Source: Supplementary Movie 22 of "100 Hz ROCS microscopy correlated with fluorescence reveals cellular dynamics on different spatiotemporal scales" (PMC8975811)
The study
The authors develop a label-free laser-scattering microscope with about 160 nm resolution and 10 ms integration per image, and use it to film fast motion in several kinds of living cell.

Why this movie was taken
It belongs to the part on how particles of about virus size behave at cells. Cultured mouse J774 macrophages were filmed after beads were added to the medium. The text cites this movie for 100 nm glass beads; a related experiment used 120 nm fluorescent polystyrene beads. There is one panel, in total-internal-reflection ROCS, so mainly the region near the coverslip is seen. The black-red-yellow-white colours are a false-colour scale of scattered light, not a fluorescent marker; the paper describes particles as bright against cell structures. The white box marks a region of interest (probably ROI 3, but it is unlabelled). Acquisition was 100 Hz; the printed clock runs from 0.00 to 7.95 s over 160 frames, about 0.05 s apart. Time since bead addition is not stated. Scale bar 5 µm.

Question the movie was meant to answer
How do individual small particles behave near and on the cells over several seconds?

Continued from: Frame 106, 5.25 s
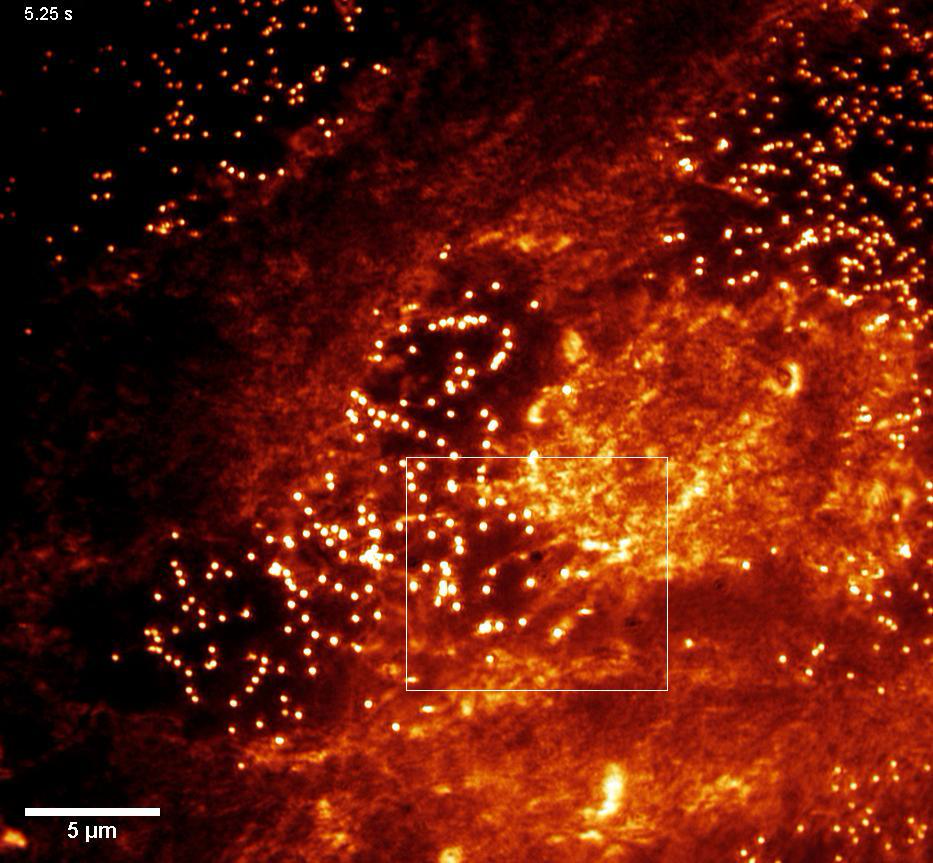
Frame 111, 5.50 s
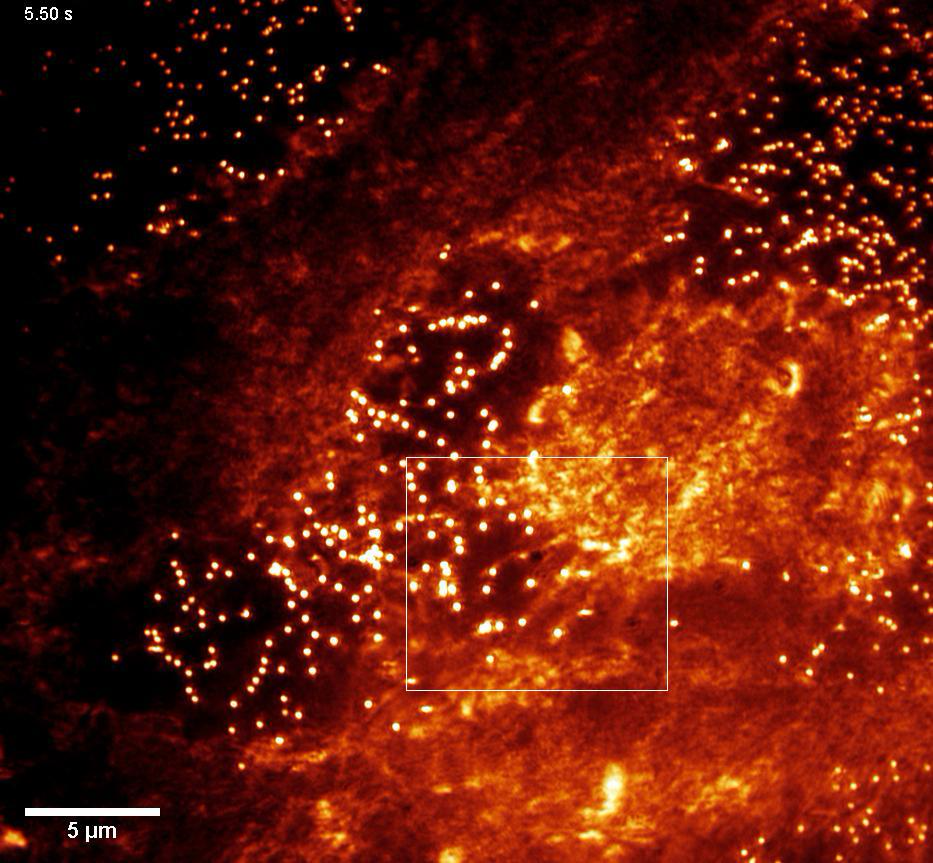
The two detained beads let go, showing that such holds near the macrophage are reversible. The one over the smoother area just outside the boxed region is still at its site at 5.25 s, starts to shift at 5.30 s and has wandered about 0.9 µm by 5.50 s. Its steps now vary from barely detectable to several tenths of a micrometre, and its path gives no sign of transport by the cell; diffusion after release from a weak bond or pocket would explain it. In the boxed region, the bead at the edge of the held cluster leaves its spot at 5.30 s.

Just left of the boxed region another bead wanders among held ones, about 0.9 µm between 5.25 and 5.50 s, without yet stopping. At the central macrophage's lower margin a bead lies about 1 µm from the last one seen there, so slow movement and replacement both remain possible. Inside the gap, a held bead appears doubled at 5.45-5.50 s, by a new arrival.

In the dark upper-left area the newcomer of 5.25 s stays and another settles at 5.35 s, so capture continues there. Most other bound beads and the cell outlines persist, with no visible uptake.

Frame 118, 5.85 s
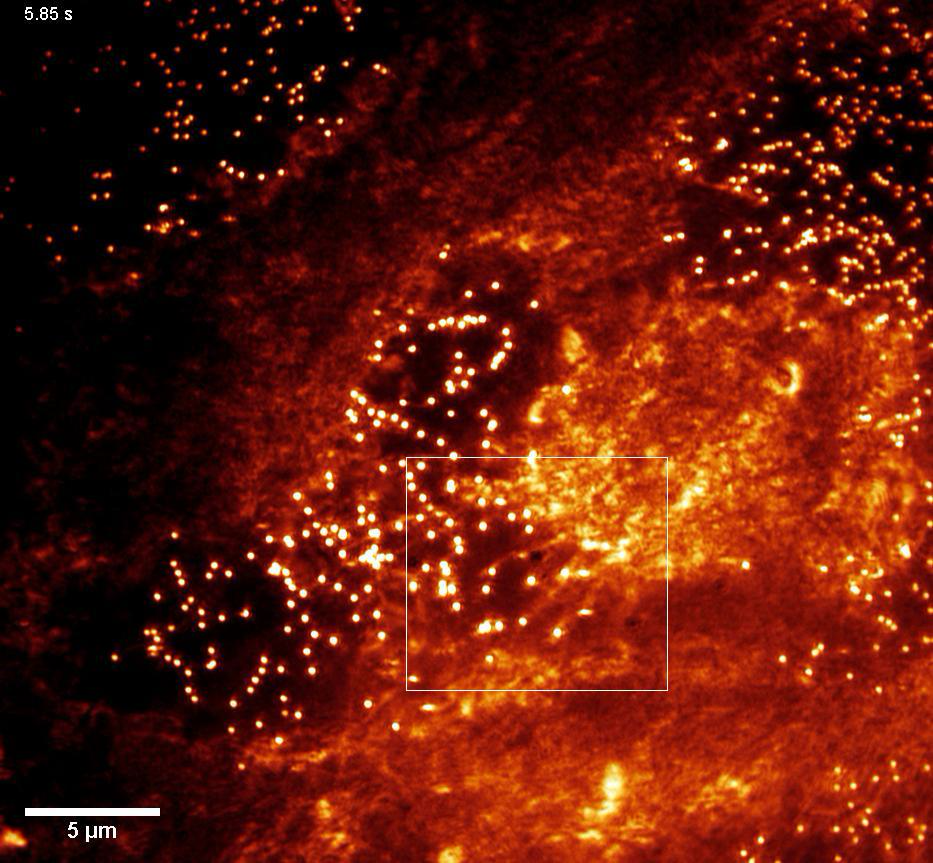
A bead just left of the boxed region changes from wandering to holding. After moving through 5.50 s, it stays within about 0.1 µm from 5.60 to 5.85 s, so the surface there has caught it at least briefly; membrane or glass could be responsible.

Elsewhere diffusive exchange continues. The bead released outside the boxed region shifts about 0.5 µm between 5.50 and 5.55 s, is faint at 5.60 s and then fades, probably moving away from the glass. Elongated spots appear over the same smoother area at 5.70 s, the farthest roughly 3 µm apart; one is still visible, shifted, at 5.75 s. They are probably beads moving during exposure, and one could be the earlier bead returning. Along the central macrophage's upper margin, a bead wanders from 5.50 to 5.80 s without sticking. Here the cell or nearby glass meets beads without retaining them.

Other contacts also end: the bead at the central cell's lower margin and the extra one inside the gap are absent by 5.85 s, so the doubling in the gap was a visit.

Most long-held beads and cell outlines persist, with no visible inward transport or uptake.

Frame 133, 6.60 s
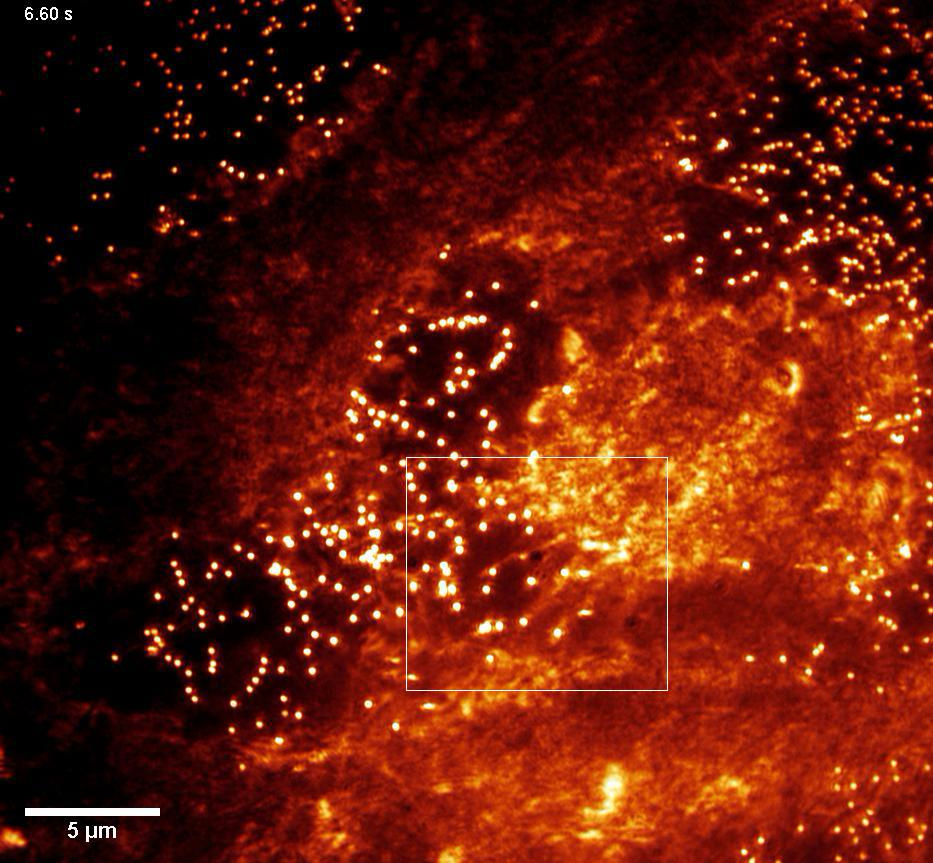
The bead just left of the boxed region unbinds, diffuses and is caught again. It holds its place until 5.90 s, starts moving at 5.95 s, and is seen in every following view as it turns along a path of a few tenths of a micrometre per frame. At 6.20-6.25 s it stops at the box's left edge, about 1 µm from its first site, and stays there to 6.60 s. The unbroken path makes replacement by a second bead unlikely, and its turns give no sign of motor-driven transport.

A firmer hold also fails once: in the dark upper-left area a bead in place since the start leaves at about 5.90 s. It is an exception, since nearly all the other long-held beads remain, so most attachments are much stronger than the ones that reverse near the cell.

By 6.60 s new beads also sit just inside the top of the boxed region, in the far-left dark area and below the central macrophage's lower margin, all too recently to call bound.

The beads lining the gap stay put. The cell outlines hold, with no visible uptake.

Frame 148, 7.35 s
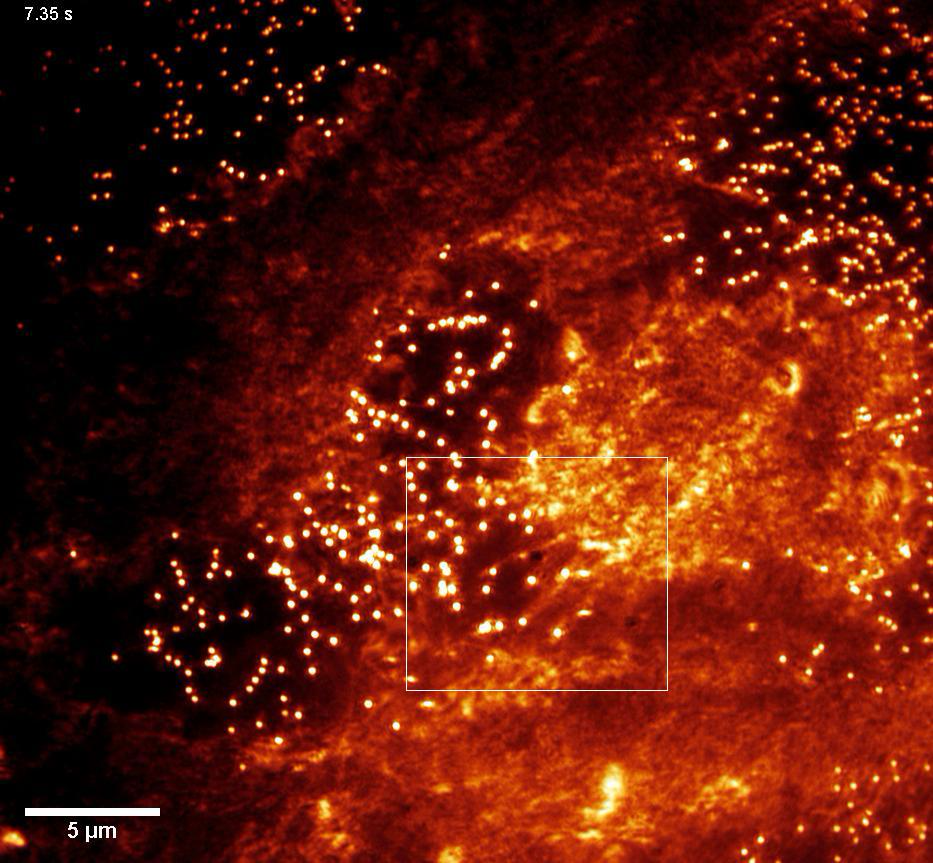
Surface search ends in capture at several sites. A bead crosses the far-left dark area, seen at 6.60 and 6.90-7.10 s as it nears its final site, and from about 7.15-7.20 s it stays there within about 0.2 µm. With so little cell scattering, it has probably adsorbed to glass. The bead new at 6.60 s just inside the top of the boxed region moves against a held neighbour by 6.70 s and stays beside it through 7.35 s; a sticky patch shared by the two is likely, though it need not reflect cell receptors. Another bead becomes fixed in the dark upper-left area at about 6.70 s.

The relocated bead at the boxed region's left edge stays within about 0.1 µm through 7.35 s, which supports renewed binding after its move.

Near the central macrophage, by contrast, contacts stay loose. The bead below its lower margin at 6.60 s moves within a few tenths of a micrometre until about 6.95 s and has left by 7.35 s, when others appear near that margin.

Beads lining the gap and the cell outlines hold, with no directed inward transport or uptake visible.

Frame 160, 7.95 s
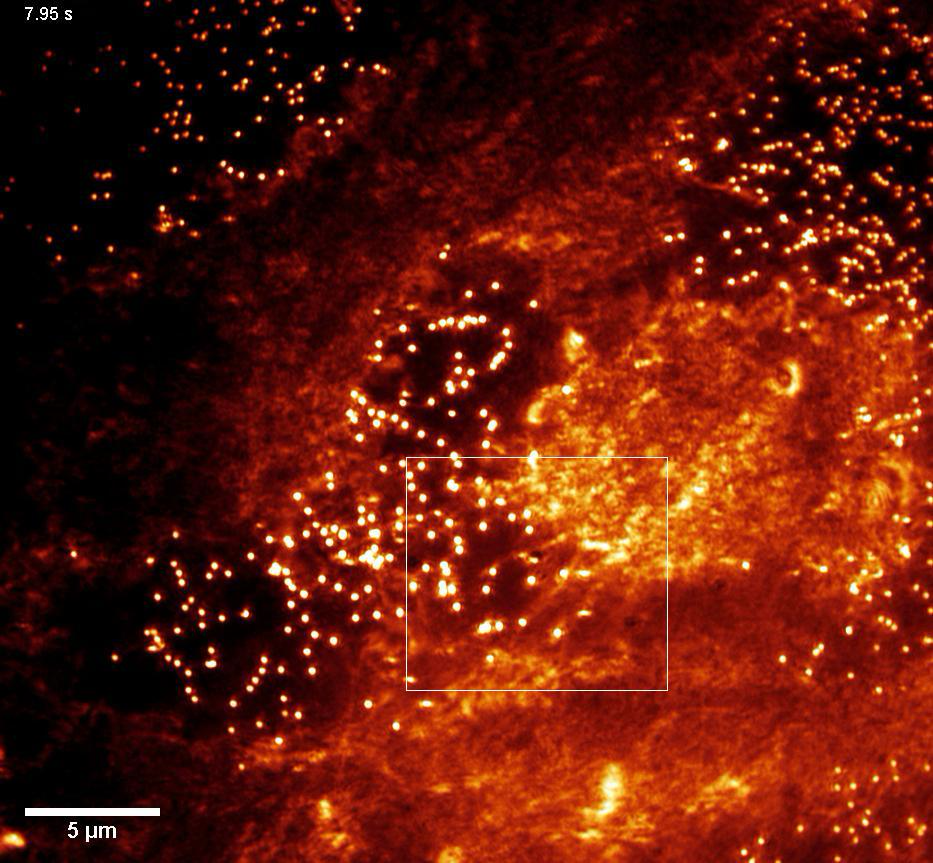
The macrophages end the movie much as they began, but the surfaces around them now carry more beads. Those caught just above the gap, inside the top of the boxed region and in the dark areas to the left are all still in place, including the one that reached the far left at about 7.15-7.20 s. Over the whole movie at least 16 beads have become held, mostly over weakly scattering areas, while only one clear loss is seen among about 300 bright beads present at the start. Once a bead is firmly attached, it nearly always stays.

The bead that relocated along the boxed region's left edge remains within about 0.1 µm, now roughly 1.7 s after reaching that site on the printed clock. This strengthens the case for renewed binding, although it cannot show whether membrane or glass holds it.

Near the central cell's lower margin contacts stay short-lived: the beads there at 7.35 s have left, and others appear too late to judge.

Beads lining the gap and the cell outlines persist. Across the movie, search, brief holds and lasting capture are visible, but directed transport and uptake are not; slower uptake remains possible.

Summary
J774 macrophages and the nearby glass form a patchy sticky surface that slowly gathers beads. At 0.00 s many beads were already held, notably along the gap's rim, and most moved less than 0.05 µm by 7.95 s. At least 16 more became held during the movie, including one above the gap (2.40 s), several in the dark left areas (1.95, 2.15, 3.00, 3.85, 5.35 and 7.20 s) and one at the top of the box (6.60 s). Only one clear loss, at about 5.90 s in the upper left, was seen among about 300 bright early beads. Most captures lay over weakly scattering areas, so glass probably took many of them.

Around them a mobile minority wandered in continuous random walks. Some paused and left: on the upper central cell (1.50-1.70 s), by the curved feature (3.15-3.25 s), in the gap (3.95-4.55 s) and outside the box (4.90-5.25 s). One bead left of the box held at 5.60-5.90 s, moved about 1 µm and held again from 6.20-6.25 s. Cell outlines stayed stable, with no clear uptake.

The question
Partly answered. Beads show long holding (gap rim, 0.00-7.95 s), diffusion along the surface (margin of the textured zone, 1.25-2.05 s; curved feature, 1.90-2.50 s), brief holds that reverse (gap, 3.95-4.55 s) and lasting new attachment (above the gap, 2.40-7.95 s). Release and rebinding of a single bead are well supported at the box's left edge (5.95-6.25 s).

How much the surface slows mobile beads depends on the clock. The companion movie stamps the same boxed frames 0.01 s apart, not 0.05 s. The tracked beads spread at about 0.5 µm²/s on the printed clock, roughly a tenth of free diffusion, but about 2.5 µm²/s on the other, roughly half of free and close to what drag near a wall alone could give. Order and distances do not change; all durations could be five times shorter.

The movie does not show whether glass, receptors or clefts hold the beads. It also cannot separate departure along the glass from departure upward, or external beads from internalised ones. Neither uptake nor sustained transport is established.

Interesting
1. Attachment is nearly one-way over weakly scattering areas, whereas the contacts followed beside the central macrophage mostly reverse. Stronger adsorption to bare glass than to membrane could explain this. Confidence in the pattern is moderate, since beads are harder to see on the textured cell; in the cause, low. Test: passivated glass, with receptor-blocked cells and a membrane label.

2. Beads line the gap's rim in rows and barely move. The membrane edge may trap them by adhesion or in a narrow cleft. The pattern is certain, the cause is not. Test: label the membrane, map its height above the glass, and compare bare with passivated beads.

3. One held bead in the box shifts by about 0.4 µm, mostly before 4.05 s, while most neighbours stay put. A loose tether, a local membrane movement or slow cortical pulling could do this. Confidence in the shift is high, in active pulling low; the cell's coarse texture shows no net displacement above about 0.01 µm. Test: track beads with labelled actin, before and after latrunculin or myosin inhibition.

